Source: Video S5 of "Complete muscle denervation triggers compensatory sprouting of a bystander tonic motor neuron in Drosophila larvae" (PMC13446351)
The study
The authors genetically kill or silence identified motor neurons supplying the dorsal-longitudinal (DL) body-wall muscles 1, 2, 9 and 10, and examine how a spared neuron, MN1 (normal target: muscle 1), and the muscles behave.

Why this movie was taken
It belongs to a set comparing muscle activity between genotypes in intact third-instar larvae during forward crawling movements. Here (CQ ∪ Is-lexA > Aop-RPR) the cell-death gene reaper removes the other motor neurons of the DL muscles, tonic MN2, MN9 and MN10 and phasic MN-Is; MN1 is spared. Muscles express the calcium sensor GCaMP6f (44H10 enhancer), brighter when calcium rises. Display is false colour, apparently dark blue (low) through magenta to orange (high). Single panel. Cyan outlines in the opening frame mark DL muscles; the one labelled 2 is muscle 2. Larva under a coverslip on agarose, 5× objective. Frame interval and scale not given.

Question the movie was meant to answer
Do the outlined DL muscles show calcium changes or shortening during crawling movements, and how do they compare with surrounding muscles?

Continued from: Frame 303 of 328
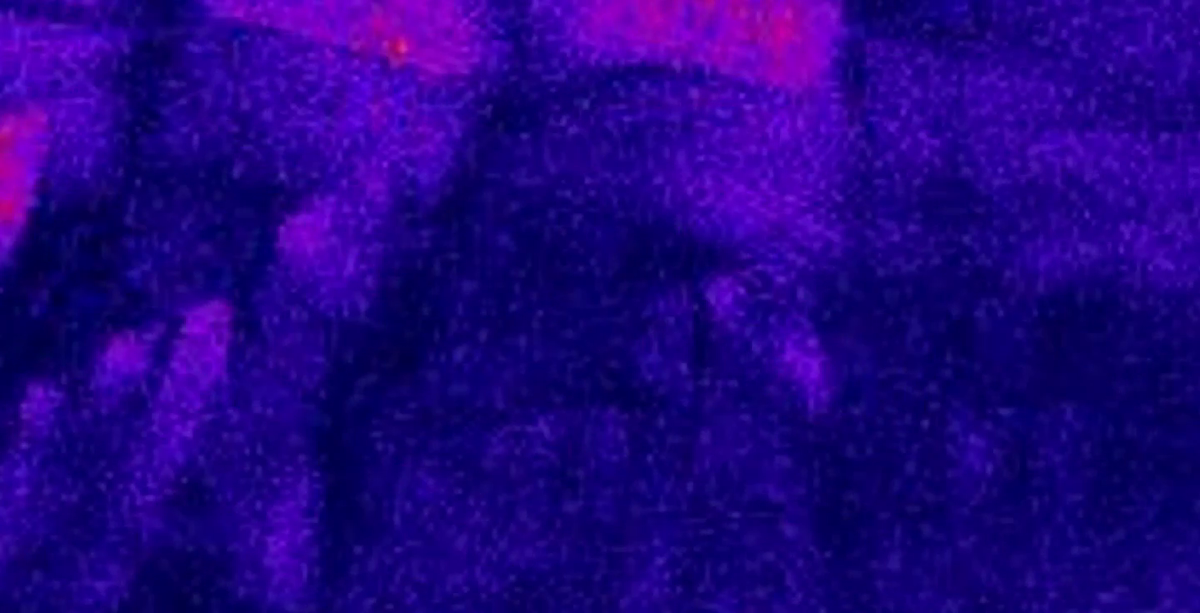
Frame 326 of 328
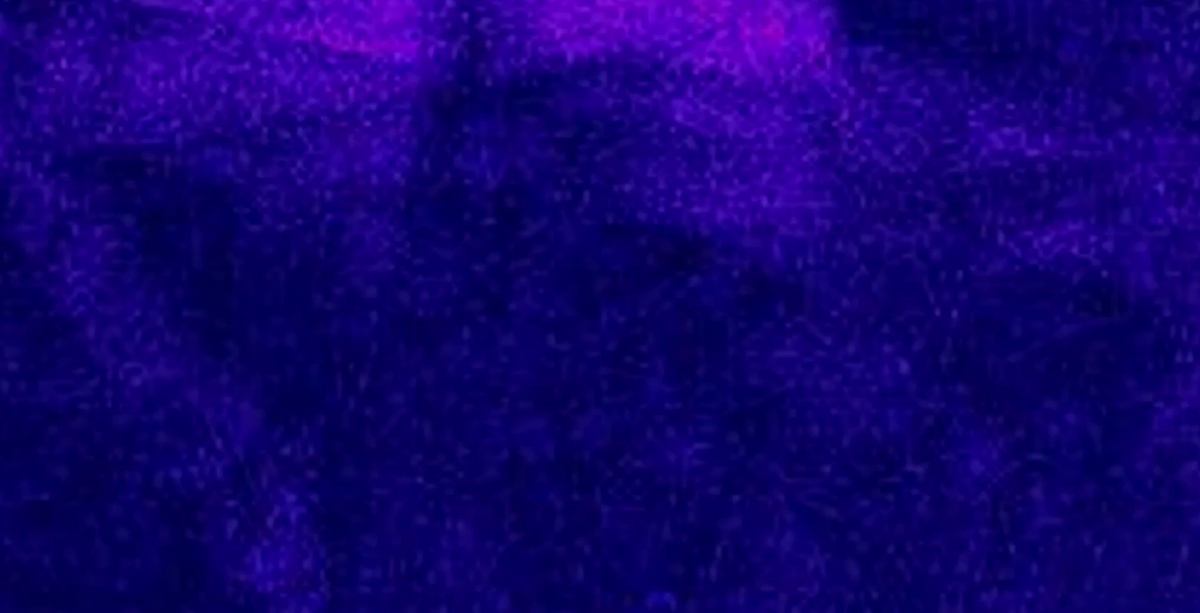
The body wall is returning to rest as the last driven muscles relax, and they do so in order. The leading segment's transverse fibres lose GCaMP6f signal first. The broad fibre beside its rear border holds on longer, briefly forming a longer continuous band, then drops quickly to near background. It was probably driven later or cleared calcium more slowly, though defocus could sharpen the drop. The segment's forward border moves out of view and its long oblique fibre returns as a faint diagonal band, consistent with re-lengthening.

The dorsal bands also keep falling, the middle one to less than half its peak, although they stay the brightest tissue; some of their contrast with the neighbouring strip is therefore anatomy, sensor level or body roll. The middle strip keeps its dim-front, brighter-rear pattern, but ends at about half its opening signal. The oblique fibres that were bright at the start have nearly vanished too. The larva may have been caught already partly active at the start, or it has moved out of focus; either way the first frames are not a clean resting baseline. Small responses in muscles 2 and 10 therefore remain hard to size.

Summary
Each larval body-wall muscle is a single fibre. Motor neurons depolarise it, calcium enters and is released from stores, and the fibre shortens; calcium is then pumped back and it relaxes. Sequential recruitment of segments drives forward crawling. No frame interval is given, so times are frame numbers.

The opening card states the genotype (CQ and 27E09 driving reaper) and the verdict "All 4 Muscles Active". Frames 47–118 are one held image. At 128–134 GCaMP6f rises dorsally in the rear and middle segments, and by 171 the leading segment's long oblique fibre has brightened. Transverse fibres stand out in the rear and middle segments by 224, and recruitment moves forward one segment by 238–254. At 254–261 dorsal bands light up in the leading and middle segments. By 266–280 the leading segment is compressed, its transverse fibres bright, while the rear ones have faded. Signal falls and the leading segment re-lengthens through 303–326. Spared neurons probably produced this wave, although focus and body roll contribute to the brightness changes.

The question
Yes, but unevenly. The dorsal band in the middle segment triples its signal at 254–266, stays bright at 280, and shortens by about a tenth with its segment; the leading band shortens by nearly a quarter. Its edge matches the outlined lower edge of muscle 9, not muscle 1, so a muscle that lost its own neuron is probably active. The middle strip, where 2 and 10 were outlined, rises by about a third at 128–134 and about 15% at 257–261, far less than the bands and transverse fibres; the leading strip brightens more and shortens. The movie thus supports activity beyond muscle 1, while muscles 2 and 10 in the middle segment are weak at best.

The companion movies give the context. In the control all the dorsal-longitudinal muscles brighten strongly, the 2/10 region about fourfold. With MN1 killed too, or silenced in the same ablation, the dorsal muscles stay flat. With the other neurons only silenced, the card calls muscle 1 strongly active and 2, 9 and 10 inactive. MN1 extending its synapses onto neighbours after they lose their neurons is therefore the likeliest cause, but no axon is visible here. Overlap, focus and the lack of a clean resting baseline limit assignment to single fibres.

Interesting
First, the leading strip brightens where the middle one hardly does (266–280). MN1 may contact different extra muscles in each segment, ablation may be incomplete, or focus may differ. The difference is visible; its cause is uncertain. Image the same larva live, then stain its motor terminals and fibres segment by segment.

Second, the middle dorsal band lights up (259) after its transverse fibres (236), and in step with the leading band. In the control movie the middle 1/9 region rises with its transverse fibres and about a segment's delay before the leading one; in other larvae muscles 1 and 9 are recruited before the lateral transverse group (PMC6994239). Re-wired drive may be late or weak, but a body roll could also mimic this. My confidence is low. Measure lags over many waves in controls and ablated larvae, with a calcium-insensitive red marker for correction.

Third, transverse fibres keep bright dorsal ends as the rest dims (280). Calcium may clear unevenly, or sarcomeres may stay compacted near attachments, concentrating the sensor. My confidence is low. Combine ratiometric calcium imaging with labelled Z-discs to separate these.

